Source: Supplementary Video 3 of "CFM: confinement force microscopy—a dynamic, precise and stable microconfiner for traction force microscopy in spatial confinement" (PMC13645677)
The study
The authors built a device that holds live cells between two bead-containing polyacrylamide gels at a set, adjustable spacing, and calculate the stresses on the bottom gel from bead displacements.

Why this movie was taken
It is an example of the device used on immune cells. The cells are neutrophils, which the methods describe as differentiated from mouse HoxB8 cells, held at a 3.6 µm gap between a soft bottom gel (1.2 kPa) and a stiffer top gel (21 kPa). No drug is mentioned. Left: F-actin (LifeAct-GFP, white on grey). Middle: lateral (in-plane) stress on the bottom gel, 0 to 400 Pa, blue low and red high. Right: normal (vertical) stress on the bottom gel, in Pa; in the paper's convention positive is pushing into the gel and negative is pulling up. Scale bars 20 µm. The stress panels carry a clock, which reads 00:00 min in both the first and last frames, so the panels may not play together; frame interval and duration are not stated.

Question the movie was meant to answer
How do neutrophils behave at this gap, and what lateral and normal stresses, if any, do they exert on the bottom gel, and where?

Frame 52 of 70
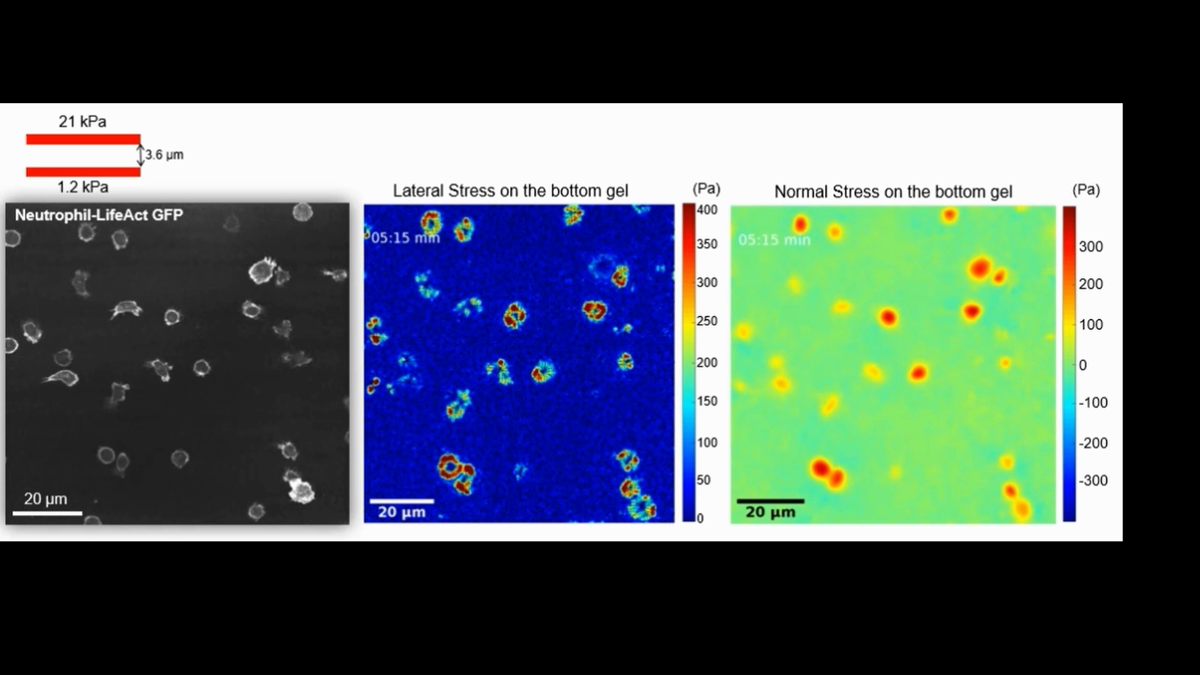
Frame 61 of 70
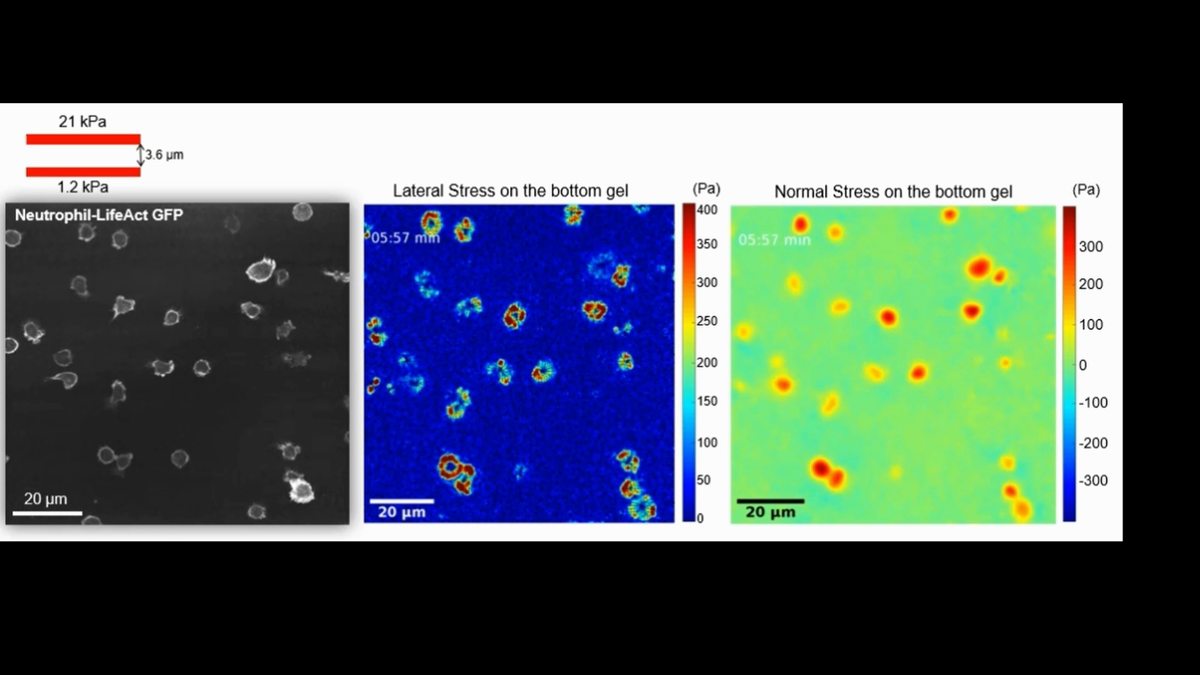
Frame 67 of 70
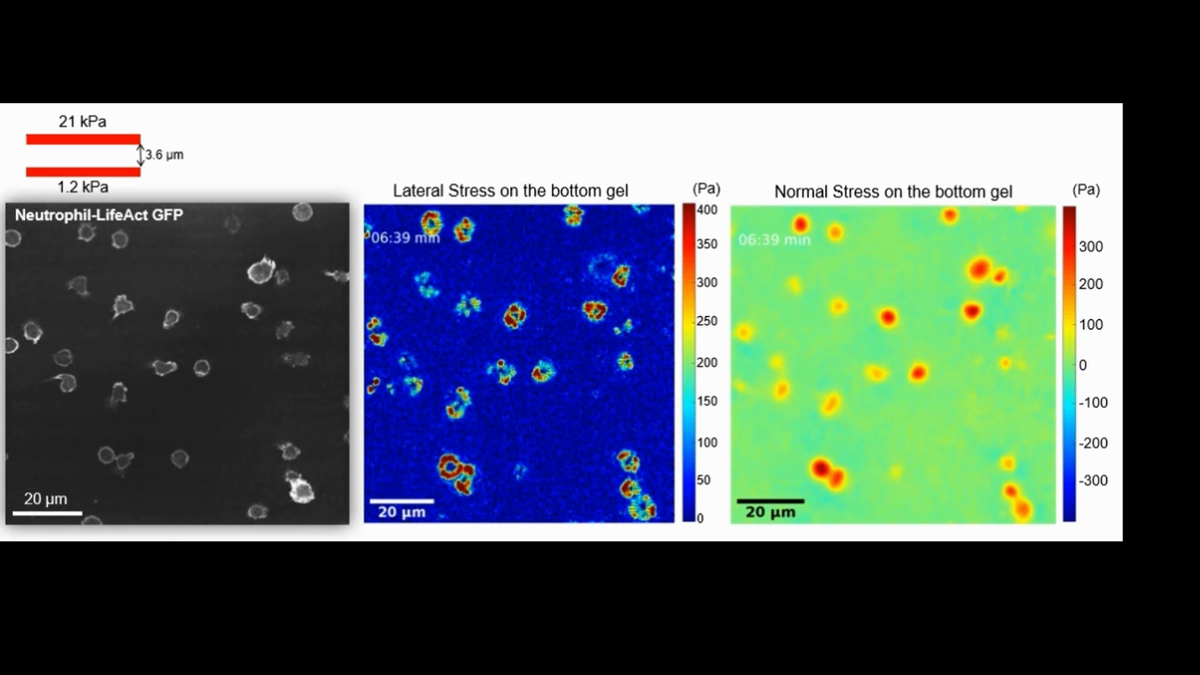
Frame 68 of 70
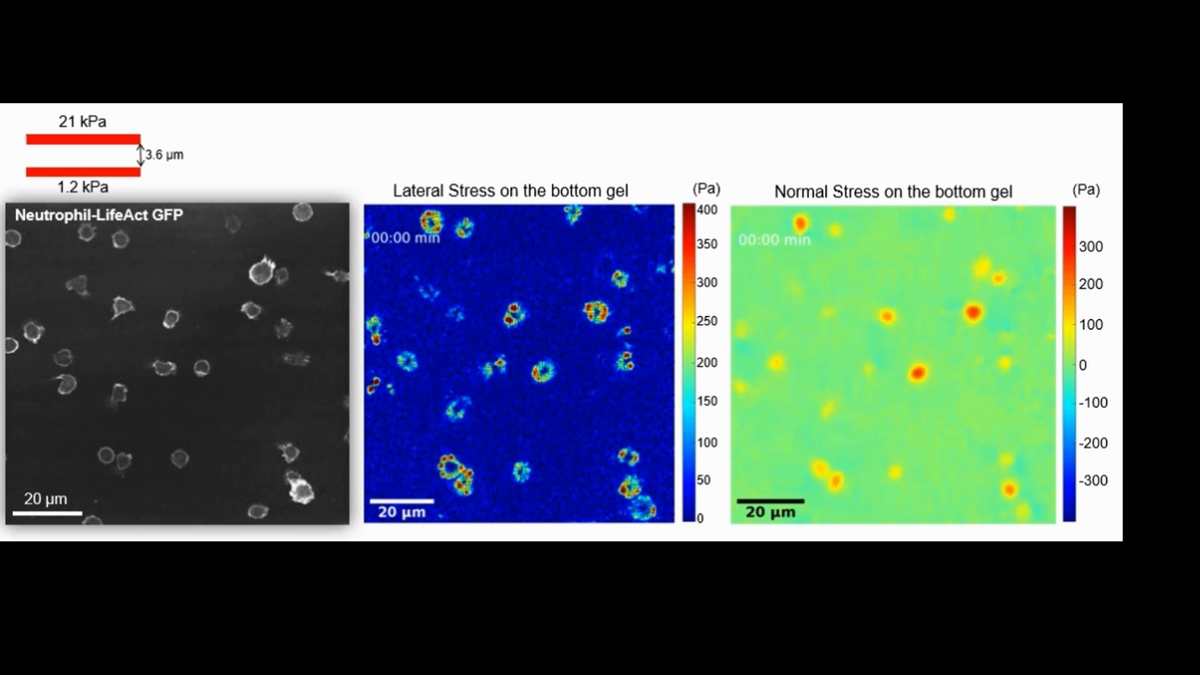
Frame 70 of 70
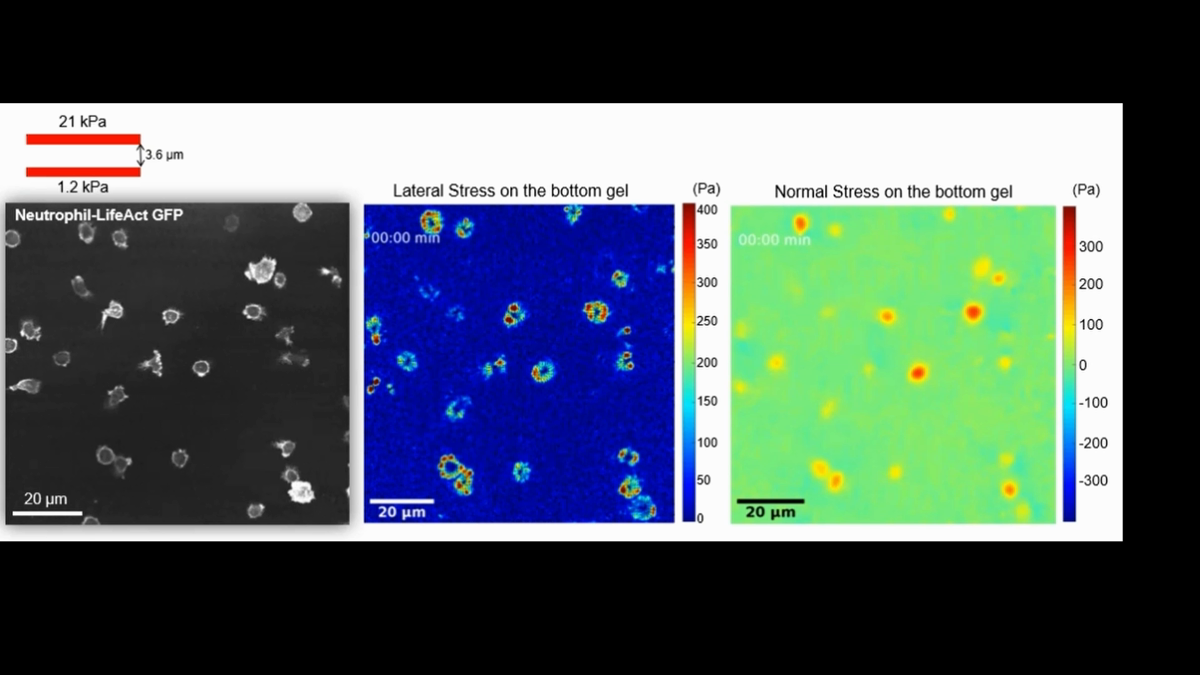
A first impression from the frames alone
Downward push peaks first, then a one-sided lateral stress crescent appears about one 21 s step later. Seen: the migrating cell's downward load becomes round and strongest at stress clock 05:57 (frames 58-62), while its lateral stress is still faint. At 06:18 (frame 64) a strong lateral crescent appears along one side, as the downward load declines. The crescent is weaker by 06:39. Both maps come from the same bead data and show the same clock here, so this order does not depend on the mismatched F-actin panel. Inference: the cell may convert body pressure into edge grip or friction, a possible push-then-grip step in confined amoeboid movement. The crescent appears to lie on the side away from the field edge, roughly the direction of earlier travel. This is a single event sampled at 21 s.

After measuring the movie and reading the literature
One neutrophil's push peaks before its sideways grip
In one squeezed, crawling neutrophil the downward push on the gel peaked one 21-second step before a one-sided sideways stress did, while the cell was turning, but both began rising together, and the same cell's earlier load peaks and an earlier reversal brought no such sideways rise.

The tests a mechanism would need came out against it or cannot be run. The first reader's order was tested within the cell: 1 of 3 load peaks is followed by a lateral rise. Tested across 20 other cells, step changes correlate best at zero lag (0.18 +/- 0.07), with nothing at one step (0.03 +/- 0.08), though most of these cells hardly move. My own alternative, that turning causes the grip, holds in 1 of 2 turns: at an earlier 169-degree reversal load rose 2.15 nN and lateral only 0.21 nN. Stress direction, top-gel force, faster sampling and adhesion or myosin perturbation are unavailable.

What is seen is one clear event. From 05:36 to 06:39 downward force goes 4.15, 6.44, 5.16, 3.99 nN and lateral magnitude 0.75, 1.90, 3.67, 3.16 nN. These changes are far above background noise, clocks match, panels register and stationary cells are flat. Lateral stress already rises 2.5-fold in the step where load peaks, so only the peaks are separated, by one sample. Afterwards load is back to its earlier value while lateral stays about four times higher, and then the movie ends. It is therefore not a push followed by a separate pulse of grip, as far as 21 s sampling can show.

The crescent is on the right to upper right (1.02 nN in one octant against 0.10 nN in each of the two lower-left ones), although a summed asymmetry index did not increase. The pressure centre turns by roughly 60-75 degrees at this time, so the crescent lies at the old front and outer side. That link is spatial and temporal, not causal.

Across 4 moving cells, 7 of 7 stops or turns came with more downward load, but a large one-sided lateral rise came with 1 of 7. Field-wide upward drift and use of the load blob to define motion weaken even the first count.

In the source paper, Supplementary Fig. 2b plots normal stress peaking about 30 s before lateral during a neutrophil's transfer between gels, and I measured 30-45 s in Video 6. The text does not remark on it, but does report decoupling of the two components in HeLa cells. Outward pushing in confined leukocytes and asymmetric traction in turning cells are known separately. What is left as new is a single turning neutrophil. Several turns, sampled at 2-5 s with stress vectors, would be needed before it means more.

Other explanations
1. Push is converted into grip (first reader). For: target step correlation 0.65 at lag +1 against 0.14 at lag 0; Video 6 order. Against: same-step onset; 1 of 3 load peaks in this cell; 20 other cells average 0.18 +/- 0.07 at lag 0 and 0.03 +/- 0.08 at +1, with 12 of 20 favouring +1 over -1. About 10%.
2. Indentation coupling (deeper push strains gel sideways). For: same-step onset. Against: lateral nearly doubles while load falls 20%; but cell (75,19), low lateral, moves in step, so it may explain the onset. About 15% as the main cause.
3. Display or splice lag. Against: matching clocks and simultaneous panel changes, stable neighbours. For: pooled map correlation, target included, 0.23 at +1 and 0.17 at 0. About 5%.
4. Sampling within the 21 s stack of a moving cell: cannot be excluded for a one-sample lag. About 10%.
5. Effect of the dim neighbour: its own stress does not change; guidance of the turn untested. About 5%.
The remaining 10% is unassigned.

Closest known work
Nearest: PMC13645677 (source, opened). Same device and cell type; Supplementary Fig. 2b already plots normal before lateral in one durotaxing neutrophil, and the text reports lateral-normal decoupling in HeLa. Left as new: one turning neutrophil with a one-sided lateral crescent.
PMC12307229 (opened, passages): confined dendritic cells push orthogonally with central actin, which rises when lamellipodia retract; no paired lateral time course in passages read.
PMC6396918 (opened, passages): keratocytes near a neighbour turn with left-right traction asymmetry and reorient before the traction dipole; unconfined, no normal force.
PMC12889812 (opened, passages, preprint): neutrophils combine expansile and tractional forces in zebrafish; no stress order found.
PMC10330213 (opened, passages): in-plane and out-of-plane neutrophil tractions regulated differently, unconfined.
PMC8775276 (opened, passages): method only.
PMC8666840, PMC9061871, PMC11643633: listed in searches, not opened.

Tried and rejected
Push-then-grip rule: 1 of 3 load peaks in the target; no mean lag in 20 other cells. Other cells' load peaks: 4 small events, lateral rises after in 3 of 4 but also with the peak in 3 of 4, uninformative.
Turn-then-grip rule: 1 of 2 turns in the target; no turn over 60 degrees that kept moving was found in 5 other mobile cells, only 5 stops, without strong asymmetry.
"Moving cells have low lateral stress", stated in my first draft: withdrawn. The target's lateral/normal is low (median 0.32) but other movers are 1.18, 1.65 and 2.68, and a stationary cell is 0.18.
A single asymmetry index around the pressure centre did not rise at the event (0.32, 0.20, 0.28, 0.37); one-sidedness rests on the octant profile and the image, because lateral stress was also uneven (at very low level) before.
Target lateral/normal at 0-63 s overlaps a neighbour and was not used. F-actin segmentation merges the neighbour at 231-294 s. Field-wide jump: rejected, stationary cells flat at 336-399 s, though slow drift exists.

